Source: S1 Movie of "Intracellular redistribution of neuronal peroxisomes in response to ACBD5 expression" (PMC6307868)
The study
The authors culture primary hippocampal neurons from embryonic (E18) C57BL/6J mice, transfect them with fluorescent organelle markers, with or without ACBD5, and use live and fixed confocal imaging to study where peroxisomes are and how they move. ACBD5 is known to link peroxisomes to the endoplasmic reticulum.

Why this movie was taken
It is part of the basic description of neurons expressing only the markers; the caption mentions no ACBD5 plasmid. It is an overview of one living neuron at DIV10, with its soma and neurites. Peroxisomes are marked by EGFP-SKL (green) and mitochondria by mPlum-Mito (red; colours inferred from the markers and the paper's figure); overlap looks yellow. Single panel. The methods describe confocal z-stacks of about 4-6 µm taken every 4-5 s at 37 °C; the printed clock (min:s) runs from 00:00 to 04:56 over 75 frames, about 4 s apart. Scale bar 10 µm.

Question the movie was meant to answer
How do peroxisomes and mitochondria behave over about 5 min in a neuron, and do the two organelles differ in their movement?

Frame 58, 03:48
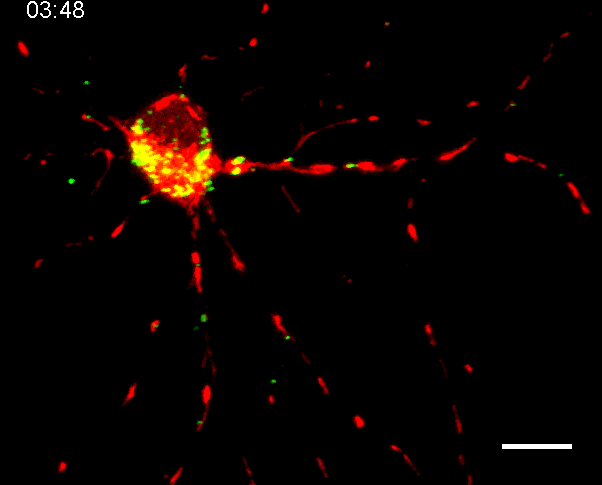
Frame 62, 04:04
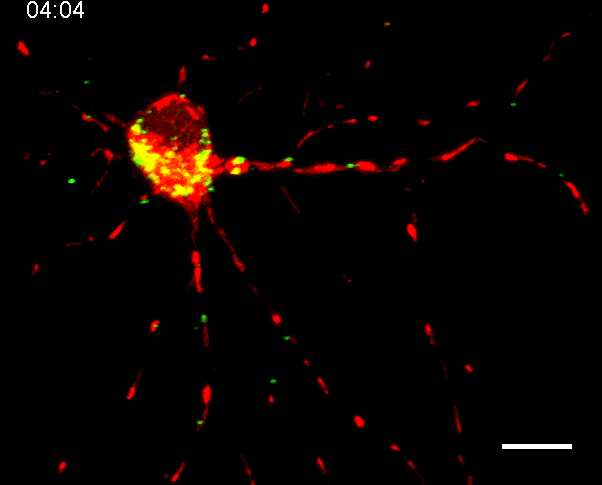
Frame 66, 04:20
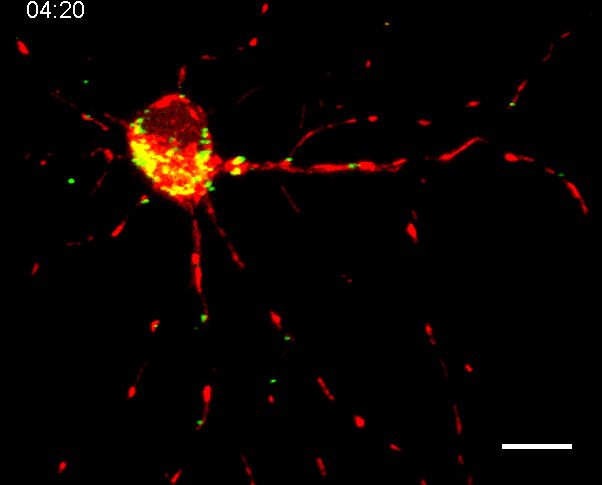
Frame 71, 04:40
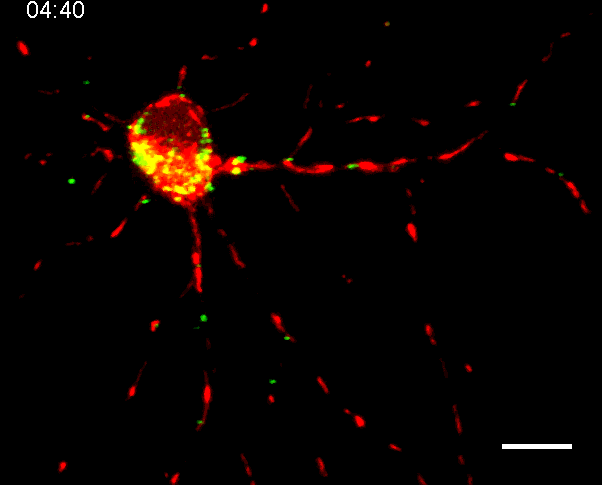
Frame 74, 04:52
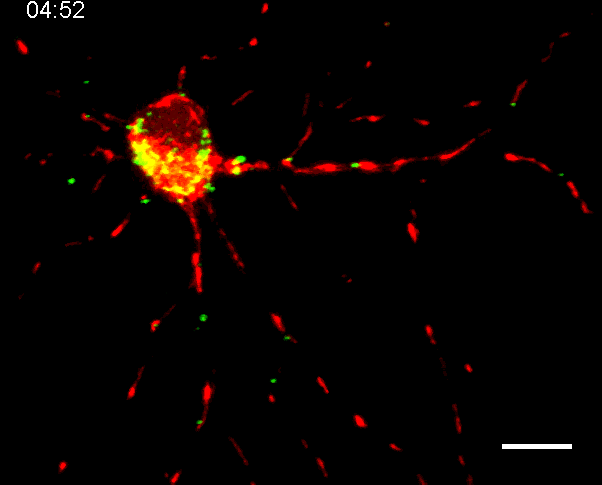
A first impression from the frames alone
Parked mitochondria may act as relay stations: arrival on the soma side, release from the far side. Seen: a small mitochondrion passes the peroxisome and meets the soma side of the next parked mitochondrion at about 04:08. That mitochondrion is longer on its far side by 04:16, and a piece separates there at 04:32 and approaches the following one by 04:40. At about 03:40 a piece likewise stands clear of the first parked mitochondrion's outer end while a strand appears further out. Known: mitochondria can fuse and divide. Inference: cargo could pass along the neurite by fusion at one end and fission at the other, so the departing organelle need not be the one that arrived. One organelle sliding past is the simpler alternative and cannot be excluded at 4 s sampling.

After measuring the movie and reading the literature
A small mitochondrion probably slides past parked ones
In a nerve-cell branch a small mitochondrion meets a parked one and what leaves the far side is as bright as what arrived, which is best read as one organelle sliding past, though no test here can show whether the two briefly fused.

What cannot be tested comes first: one-colour matrix label at 4-5 s cannot show whether two touching mitochondria fused or mixed contents. The choice below rests on position and brightness in a few events.

Several mitochondria sit parked along one thin neurite while smaller ones travel between them. The first reader saw one arrive at the soma side of a parked mitochondrion and a piece leave the far side, and suggested a relay by fusion and fission.

The sequence is real. The bead is isolated at frame 62, on the soma side at 63, on the far side at 64, tucked there until 68, separate at 69 and beside the next parked mitochondrion at 71-72. It crosses within one frame at about 0.7 µm/s and pauses on the exit side.

Brightness gives the most useful test. The bead brings 3,554 units, the pair holds 3,564 ± 521 extra, and 3,530 ± 153 leaves. In S2 a piece of 3,033 ± 393 merges with a parked mitochondrion for 50 s, which becomes brighter but not longer, and 2,906 ± 183 leaves the opposite end. So the sizes match in two of two encounters clean enough to balance. A relay would need matched fission both times. In seven of seven inferred crossings by dim strands the emerging strand is dim too, unlike a piece budded from a bright organelle.

Several results limit this. Chance size matches are not rare (about one in six each, under an assumed size range). Two of the seven dim strands change brightness by more than a quarter. The encounter at the first parked mitochondrion is too crowded to balance and the last is unfinished when the movie ends. Retention of 30% of the bead would probably have been seen, 10-20% not, and equal exchange never. If the movie is a maximum projection, as the paper's figures are, side-by-side signals need not add.

I favour one organelle sliding past (about 75%, inferred), with transient fusion possible (about 17%) and a true hand-over unlikely (about 6%). This covers these encounters only, not neurons in general.

The paper cites this movie for frequent fusion and fission without a test in the passages read, and Fig 2D plots a track crossing a parked cluster. The nearest opened paper, PMC4705540, already describes moving mitochondria fusing with or passing stationary ones and tests exchange by bleaching. PMC8216566 models the servicing idea, PMC3368829 shows movers crossing unmixed before mixing over hours, and PMC4798454 puts fusion at about one contact in 14. Only this two-event brightness balance is new, and it points to the ordinary reading.

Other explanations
1) Transient fusion, same organelle emerging, some matrix exchanged: about 17%. For: contact of 24-28 s in S1 and 50 s in S2; known elsewhere; signals adding in S2 is equally expected. Against: no net change in M2, but that only excludes large unequal exchange.
2) Relay as proposed, fusion at one end and a different piece released at the other: about 6%. For: M2 looks continuous with its longer far tip at f65-68. Against: size match in 2 of 2 balanced encounters; excess moves across in one frame; dim strands stay dim.
3) Chance replacement by an unrelated organelle: about 2%. Against: matched brightness and an almost continuous track.
4) Drift, focus or display artefact: under 1%; neighbours and the peroxisome stay put.

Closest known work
Nearest: PMC4705540 (opened): Drosophila motor axons; 27 of 35 fusion/fission events were between stationary and moving mitochondria; 'combined fusion and fission' likened to kiss-and-run; bleached stationary mitochondria recover abruptly as others pass; its model also lets movers 'simply pass by'. Same: mover meets parked mitochondrion and separates. Differs: organism; exchange tested. Left as new here: only a brightness balance of two events in mouse hippocampal neurites, favouring pass-by.
PMC8216566 (opened): 'Space Station' model, movers fuse transiently with permanently stationed mitochondria. Same idea of servicing; theory; no substitution of pieces.
PMC3368829 (opened): photoconverted mitoKaede in motor neurons; a motile organelle fuses with a stationary one; moving ones at first traverse the converted region without converted label (abstract), and carry both colours after hours. In effect the proposed photolabel test.
PMC4798454 (opened): in cortical neurons one in every 14th contact ends in fusion; supports pass-by as prior.
PMC3359327 (opened): fusion-then-fission pairs in HeLa and MEF, not neurons.
PMC2782096 (a lead from memory): not in the open collection; nothing claimed.

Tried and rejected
Net exchange at M2: -329 ± 320 units, no significant change; losses or gains under about 20% of the bead are below the reach of the test. M1 balance: unusable (tail, nub beside the peroxisome, dim strand in f54-62). A dim strand (peak 193-312) appears on the soma side of M1 at f61-64 after one beyond it vanishes; crossing in the opposite direction is only inferred. Dim-strand masses across M2/M3 match within ±25% in five of seven and fail in two (f27 to f29, 0.69; f53 to f54, 1.78). First residual baseline wrongly included f71-72 and was redone. Kymographs of two other S1 neurites and S2's main neurite were only viewed, not balanced. Searches for bypass of parked mitochondria found no direct paper.

